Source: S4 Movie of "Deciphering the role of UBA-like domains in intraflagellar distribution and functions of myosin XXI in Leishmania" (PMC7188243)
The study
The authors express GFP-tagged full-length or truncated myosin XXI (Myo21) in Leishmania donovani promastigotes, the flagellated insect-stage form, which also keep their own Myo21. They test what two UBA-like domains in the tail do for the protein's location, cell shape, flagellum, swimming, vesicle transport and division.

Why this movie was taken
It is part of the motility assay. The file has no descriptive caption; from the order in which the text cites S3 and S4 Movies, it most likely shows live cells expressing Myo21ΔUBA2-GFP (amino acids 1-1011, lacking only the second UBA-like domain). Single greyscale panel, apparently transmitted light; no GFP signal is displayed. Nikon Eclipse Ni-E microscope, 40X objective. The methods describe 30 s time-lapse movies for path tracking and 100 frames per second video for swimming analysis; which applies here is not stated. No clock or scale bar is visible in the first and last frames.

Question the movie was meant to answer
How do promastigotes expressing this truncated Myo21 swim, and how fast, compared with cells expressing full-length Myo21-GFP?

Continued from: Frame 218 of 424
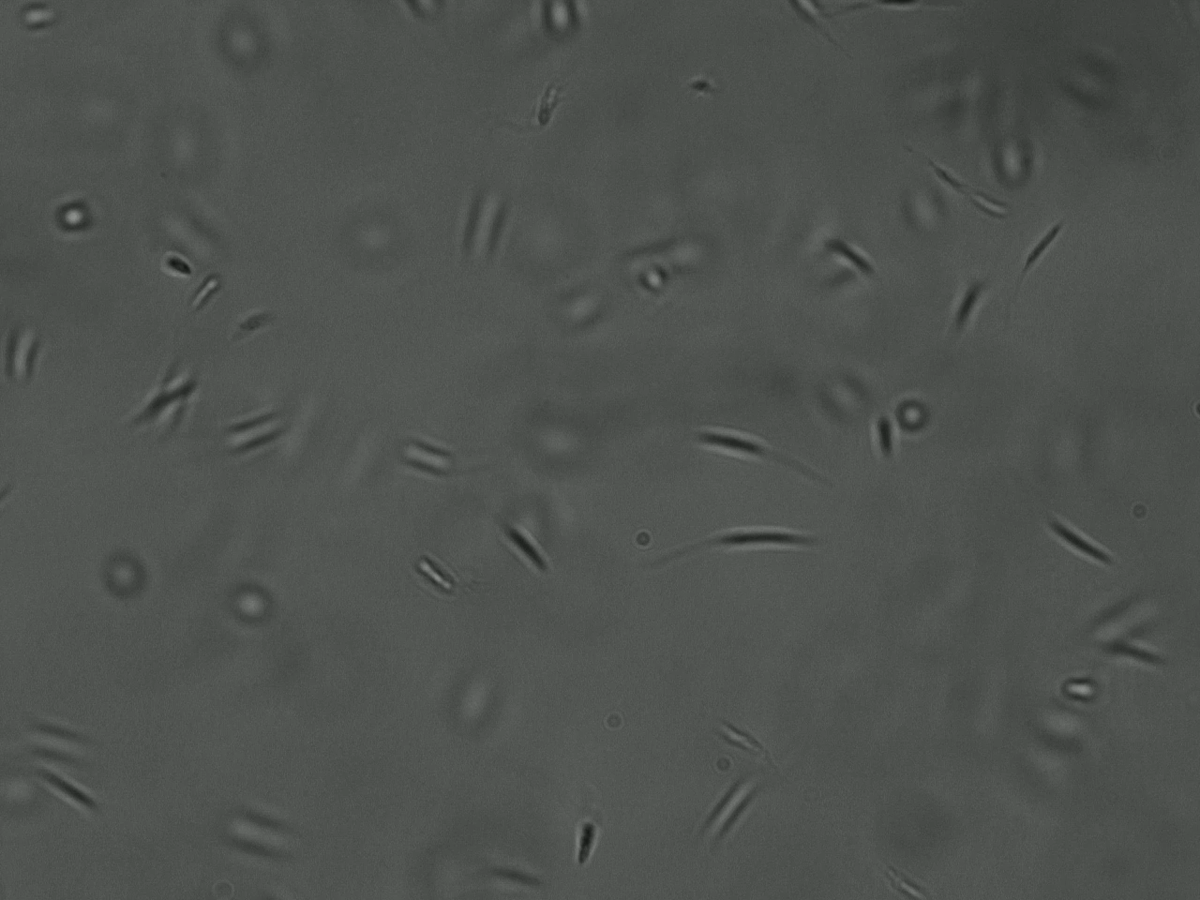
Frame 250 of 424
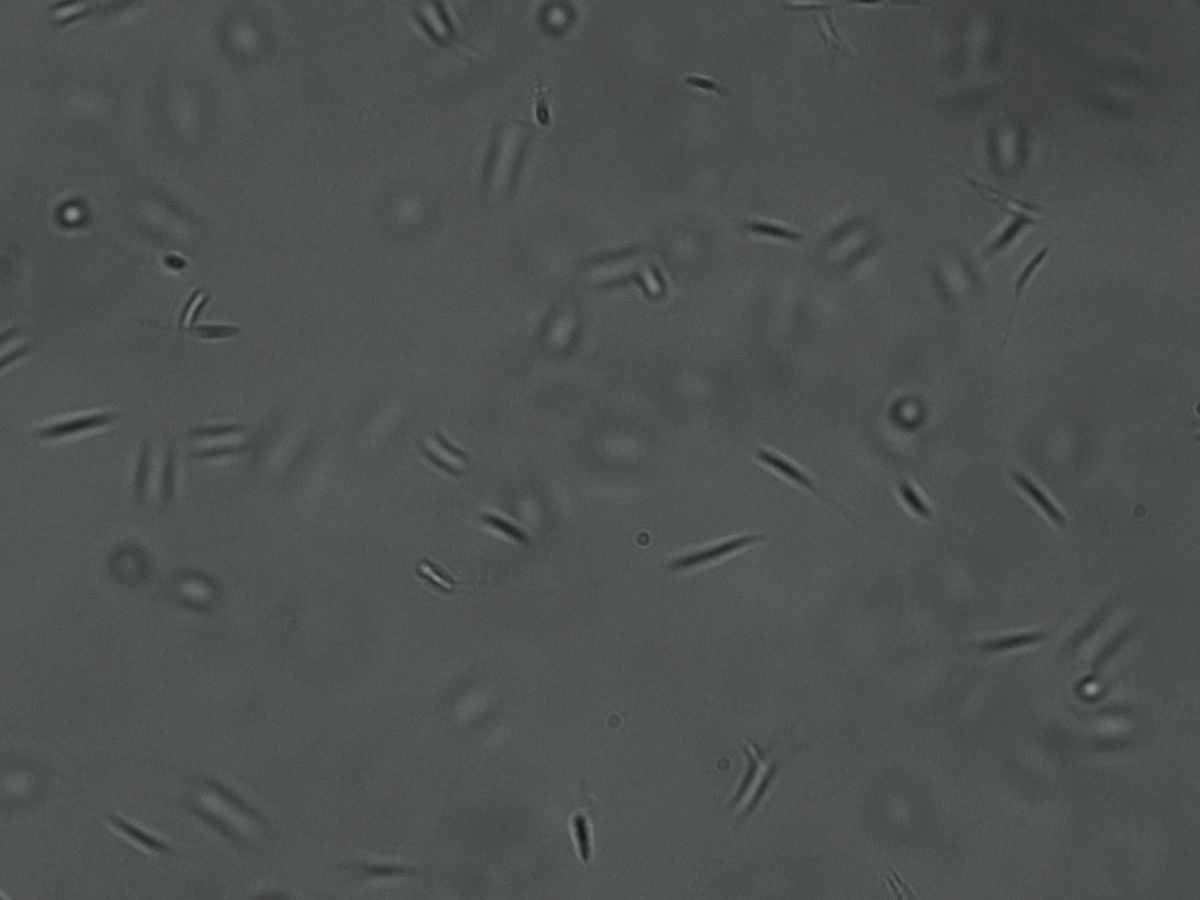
The promastigotes keep pulling themselves forward, and steering again shows as a flagellum pointing off-axis before the body follows. The two opposed central spindles each swing into line with where their flagellum pointed, one advancing nearly a body length and the other about half. The compact upper cell reopens into a spindle almost in place, while a slender cell below it runs well over a body length behind a long flagellum. At the right, one cell leaves its crossing partner by more than a body length, and on the left the crossed cells separate, confirming passing contact.

The end-to-end pair again moves together, with a flagellum trailing, still fitting joined daughters. A separate spindle swims more than a body length up to the rim of the pair, making a T-shape that is probably incidental. Another cell turns crosswise against its neighbour, forming a new V from separate cells.

The stalled flagellated cells barely travel, so uneven propulsion persists. Most swimmers now cover about half their earlier ground over the same number of frames, but two companion movies slow near the same point, so changed playback timing is likelier than tiring. Any deficit relative to full-length Myo21 remains unresolved.

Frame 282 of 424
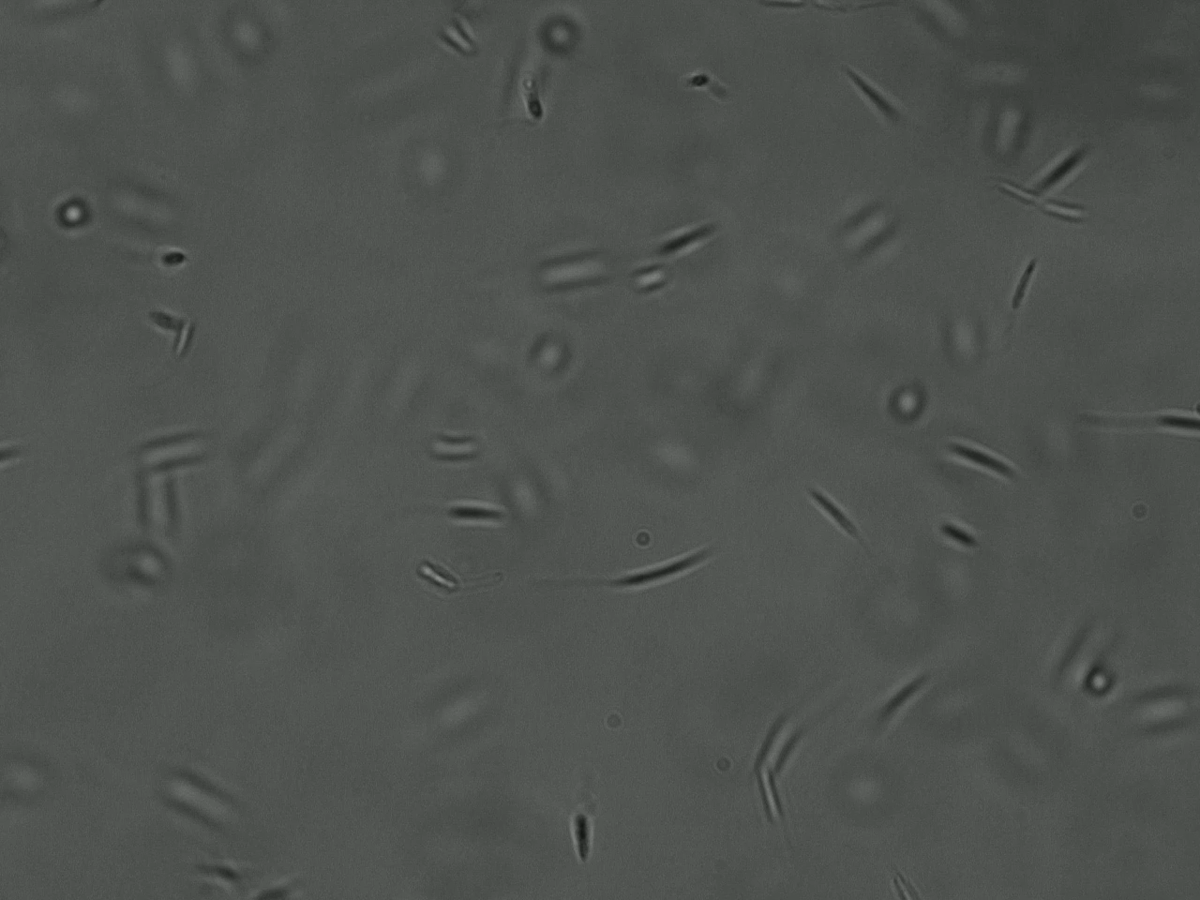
The promastigotes keep pulling themselves flagellum first. The two opposed central spindles again move in opposite directions, one by slightly more than a body length and the other, bowed behind a long flagellum, by less. Another cell enters at the right edge with its flagellum well ahead of its body. Long, working flagella thus recur despite the truncated Myo21.

The spindle that formed the T slides across the upper-right end-to-end pair and clears its other side, confirming an incidental crossing. The pair stays aligned as it shifts, so joined daughters remain likely. Shape alone is weak evidence, however: two lower bodies pass through an X into a bent end-to-end arrangement, apparently drawn in opposite directions by flagella at their outer ends. The left-hand V likewise becomes a cross, then opens as its cells slide past each other.

One stalled cell's flagellum alternates between a nearly straight and a tip-hooked outline while its body stays put. Such repeated reshaping favours residual beating against adhesion or without effective coordination, though passive bending remains possible.

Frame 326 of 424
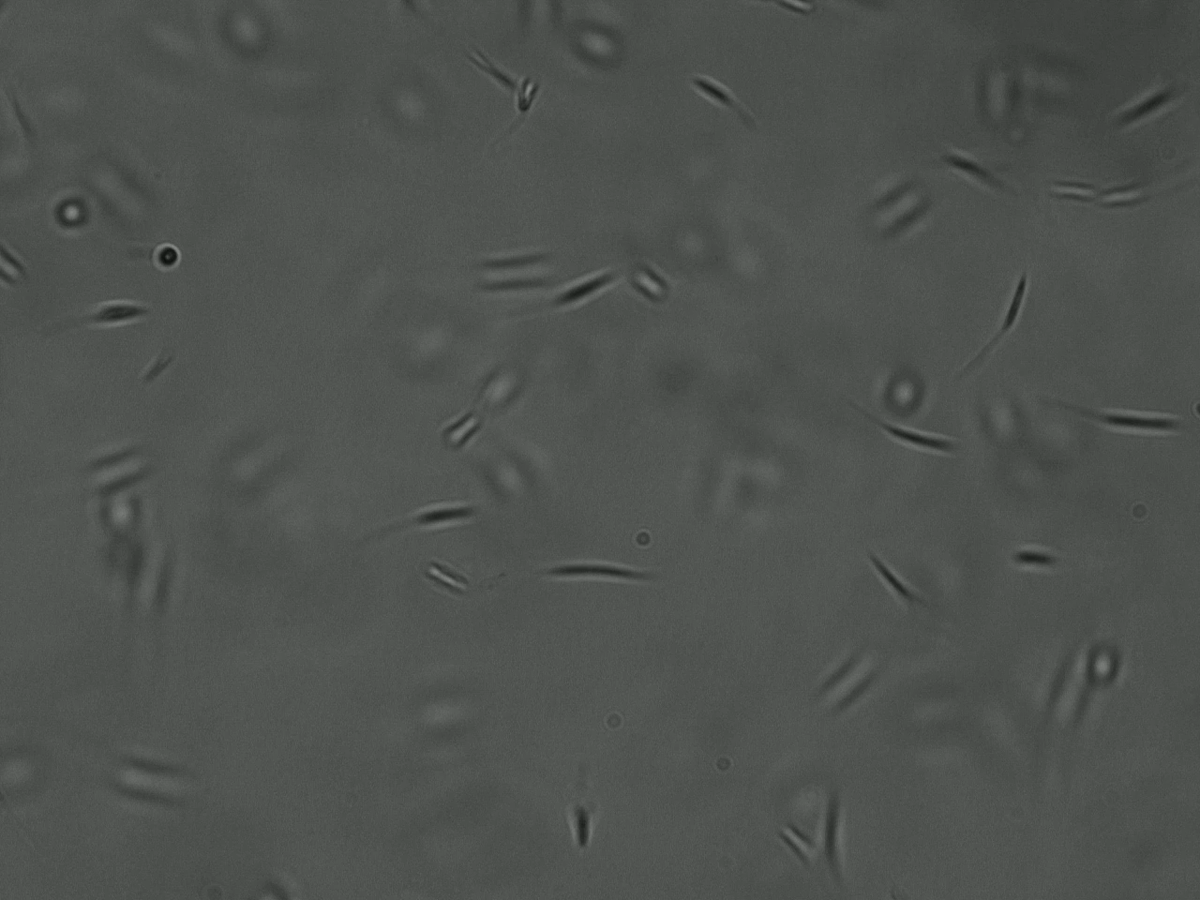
The promastigotes keep pulling themselves behind their flagella while steering. One of the two opposed central spindles runs more than one and a half body lengths toward the end where its flagellum showed before, and the other moves over half a length the opposite way. The left-moving member of the nearby contact slides past its short neighbour, which mainly turns on the spot.

The bent end-to-end arrangement in the lower field comes apart: one body leaves up and away, the other downward, each toward its outer flagellated end. They were therefore separate cells crossing. Another spindle curves downward past them for about two body lengths. By contrast, the upper-right pair advances together, inner ends still meeting, with a flagellum visible at its leading end, so joined daughters remain the best explanation there.

The left-hand cross opens too, one cell moving off behind its flagellum, while the neighbouring short cell tilts end-on. The hooked-flagellum cell and the lower upright cell hardly travel, so uneven propulsion persists without a known cause.

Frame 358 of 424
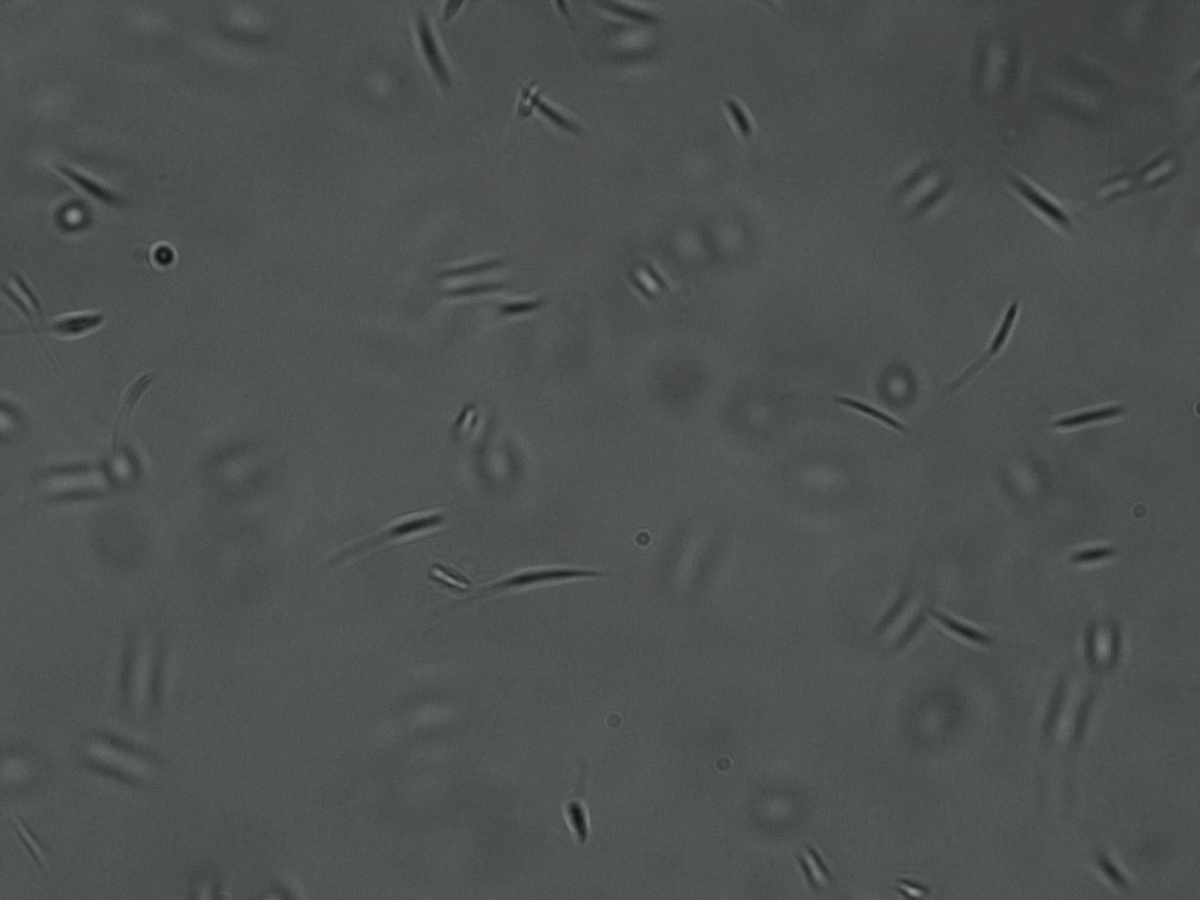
The promastigotes keep pulling themselves along behind their flagella. The clearest case is the right-moving member of the opposed central pair, now a slender lower-right cell: its flagellum shows ahead of it, and the body travels about one and a half lengths that way. An upper-right spindle covers about one length toward the end where its flagellum was visible. The other opposed spindle continues its own way for about half a length, curving as its flagellum passes the nearly stationary short cell, while a smaller cell ahead moves a similar fraction behind a long flagellum. With truncated Myo21, thrust and steering still coexist, though waves remain unresolved.

The upper-right pair travels and turns as a unit with its inner ends still meeting, so joined daughters remain likely; no separation occurs.

An upper stalled cell stays put, its flagellum plainly extended, while a neighbouring spindle slides across it and out the other side. Being out-swum in the same fluid points to local adhesion or ineffective beating, not a shared constraint. The lower upright cell likewise only tilts slightly.

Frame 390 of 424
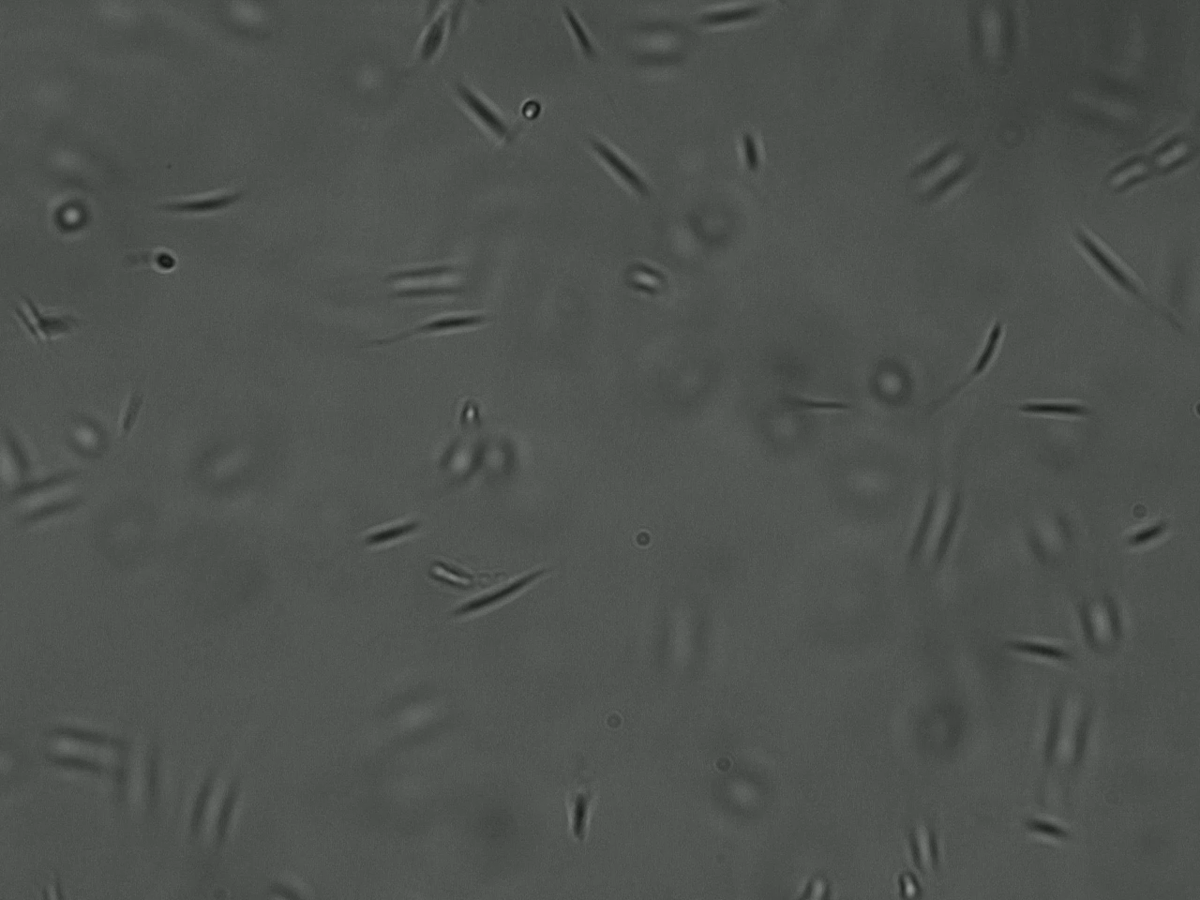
The promastigotes keep pulling themselves along behind their flagella. A right-hand spindle advances about one body length toward its leading end, where a long flagellum now shows. A slender upper-left cell runs farther while swinging nearly crosswise, and a central cell covers most of a body length toward a newly visible flagellum. Even a defocused cell at lower right climbs about one length with a faint flagellum ahead of it, so this mode extends beyond the focal plane.

The spindle that slid across the upper stalled cell pulls clear by about a body length as another approaches. The stalled cell becomes a compact, probably end-on profile but stays put, as if tethered or beating ineffectively. The lower upright cell also barely travels, so propulsion remains uneven.

The end-to-end pair shifts together, inner ends still nearly meeting, so joined daughters remain likely without visible abscission. Beat waves are still unresolved, leaving any effect of losing UBA2 undetermined.

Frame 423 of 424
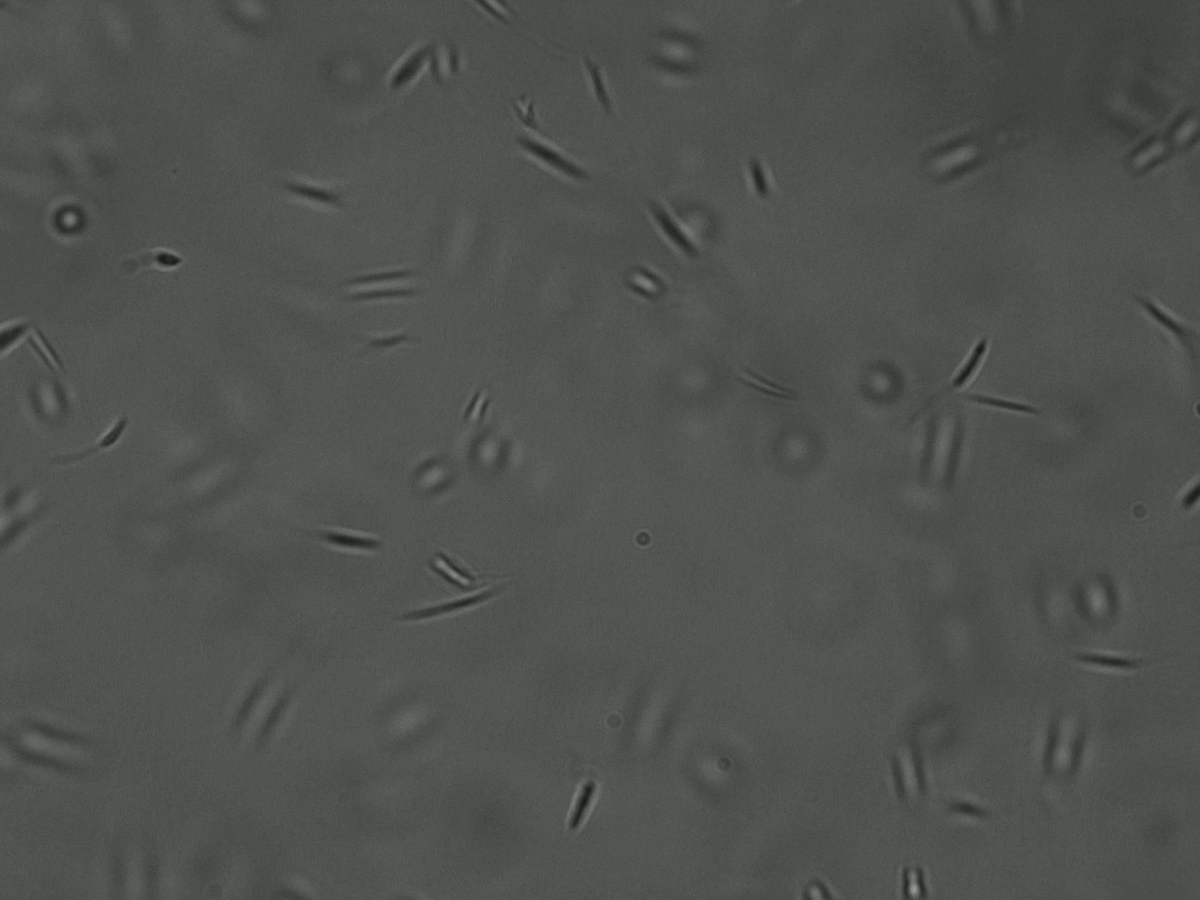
The promastigotes keep pulling themselves flagellum first to the end of the movie. A right-hand spindle shows a long flagellum and moves most of a body length toward it, until its front meets another cell's flagellum. The defocused lower-right cell climbs about one length the way its flagellum pointed. At the right edge, one swimmer runs outward, its flagellum now angled off the body axis, probably to steer.

Poor swimmers stay poor. One upper spindle slides past the compact stalled cell, which reopens into a short forked profile in place, so it had probably tilted end-on. The lower upright cell tilts and creeps slightly toward its flagellum; over the whole movie such steps add up to about one body length, so it is not rigidly fixed but pulls itself forward very slowly.

The end-to-end pair drifts to the edge still aligned, so division remains likely but is never seen to finish.

Overall, cells presumed to carry truncated Myo21 keep thrust, steering and often long flagella. Uneven propulsion has no established cause, and slower swimming needs calibrated timing and full-length controls.

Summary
Leishmania promastigotes swim with a single anterior flagellum. From other work, symmetric tip-to-base waves driven by axonemal dynein pull the body forward, and asymmetric base-to-tip beats turn it [PMC7595685]. Myo21, an actin-based motor, could affect this only indirectly, for example through flagellar assembly or membrane traffic.

With no usable clock, times are frame numbers. At frame 1 most cells were slender and randomly oriented. By frame 11, neighbours were moving along their own axes in different directions, which a current cannot explain. Flagellum-first runs appeared at frame 13 and recurred to frame 423; one long spindle crossed nearly the whole field, about eleven body lengths, by frame 164. Steering showed when bodies swung into line with an off-axis flagellum (99–121, 153–175). Long flagella were clear from frame 87, some longer than the body (99, 141). Most contacts were crossings, and many round profiles were spindles tilting end-on. A few flagellated cells mostly pivoted, advancing about one body length in the whole movie. No beat wave or completed division was visible. Displacement per equal number of frames roughly halves after about frame 216, but two companion movies do the same, so this is probably playback timing, not tiring.

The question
Partly answered. How they swim is fairly clear: many cells, presumably expressing Myo21ΔUBA2-GFP, run flagellum first on straight or gently curved paths, while others turn or barely travel (frames 13, 87, 99, 121, 218, 423). If the strain is as presumed, losing UBA2 does not abolish thrust, steering or long flagella, though expression in each cell is not shown and all keep native Myo21. Waveform and beat frequency are unresolved. Speed is not answered: there is no scale bar or clock, images are repeated (2–11, 14–22), and the playback schedule changes partway. Cells here move about as far per step as those in companion movies S1 and S3, which play on a nearly identical schedule (late-half means 12, 12 and 10 pixels). However, neither file's strain is stated to us and equal capture intervals are assumed, so this is no test against full-length Myo21-GFP.

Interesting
1. At least four flagellated cells stay within about one to two body lengths of their starting positions from frame 1 to 423, yet each creeps toward its own flagellum, in four different directions, as others pass. They are unlikely to be rigidly stuck (fairly confident); weak beating, surface drag or a flexible tether could explain the creep. Flagellar reshaping in two of them (121–153, 250–282) suggests residual beating. Test: high-speed imaging of their flagella, in passivated chambers and full-length controls.

2. An end-to-end pair moves and turns together from about frame 67 to the end at nearly constant spacing, flexing at the join. Flagella appear at both outer ends, trailing (110–121, 207–261) and leading (175, 315–326), as expected of posteriorly joined daughters with one outpulling the other (fairly confident about joining). Whether abscission is delayed is unknown. Test: membrane and tubulin labels, with longer timed imaging beside controls.

3. A round profile at the left stays near its place throughout, slightly oval early and rounder later. At the right centre, a spindle that showed a flagellum (99) shortens and becomes round by about 195, then stays round to 423. Lasting roundness can therefore mean a promastigote standing end-on, perhaps on its tip, so the left profile need not be a rounded cell or debris (moderate confidence). Test: focal stacks with DNA and flagellar stains, plus GFP level per cell.

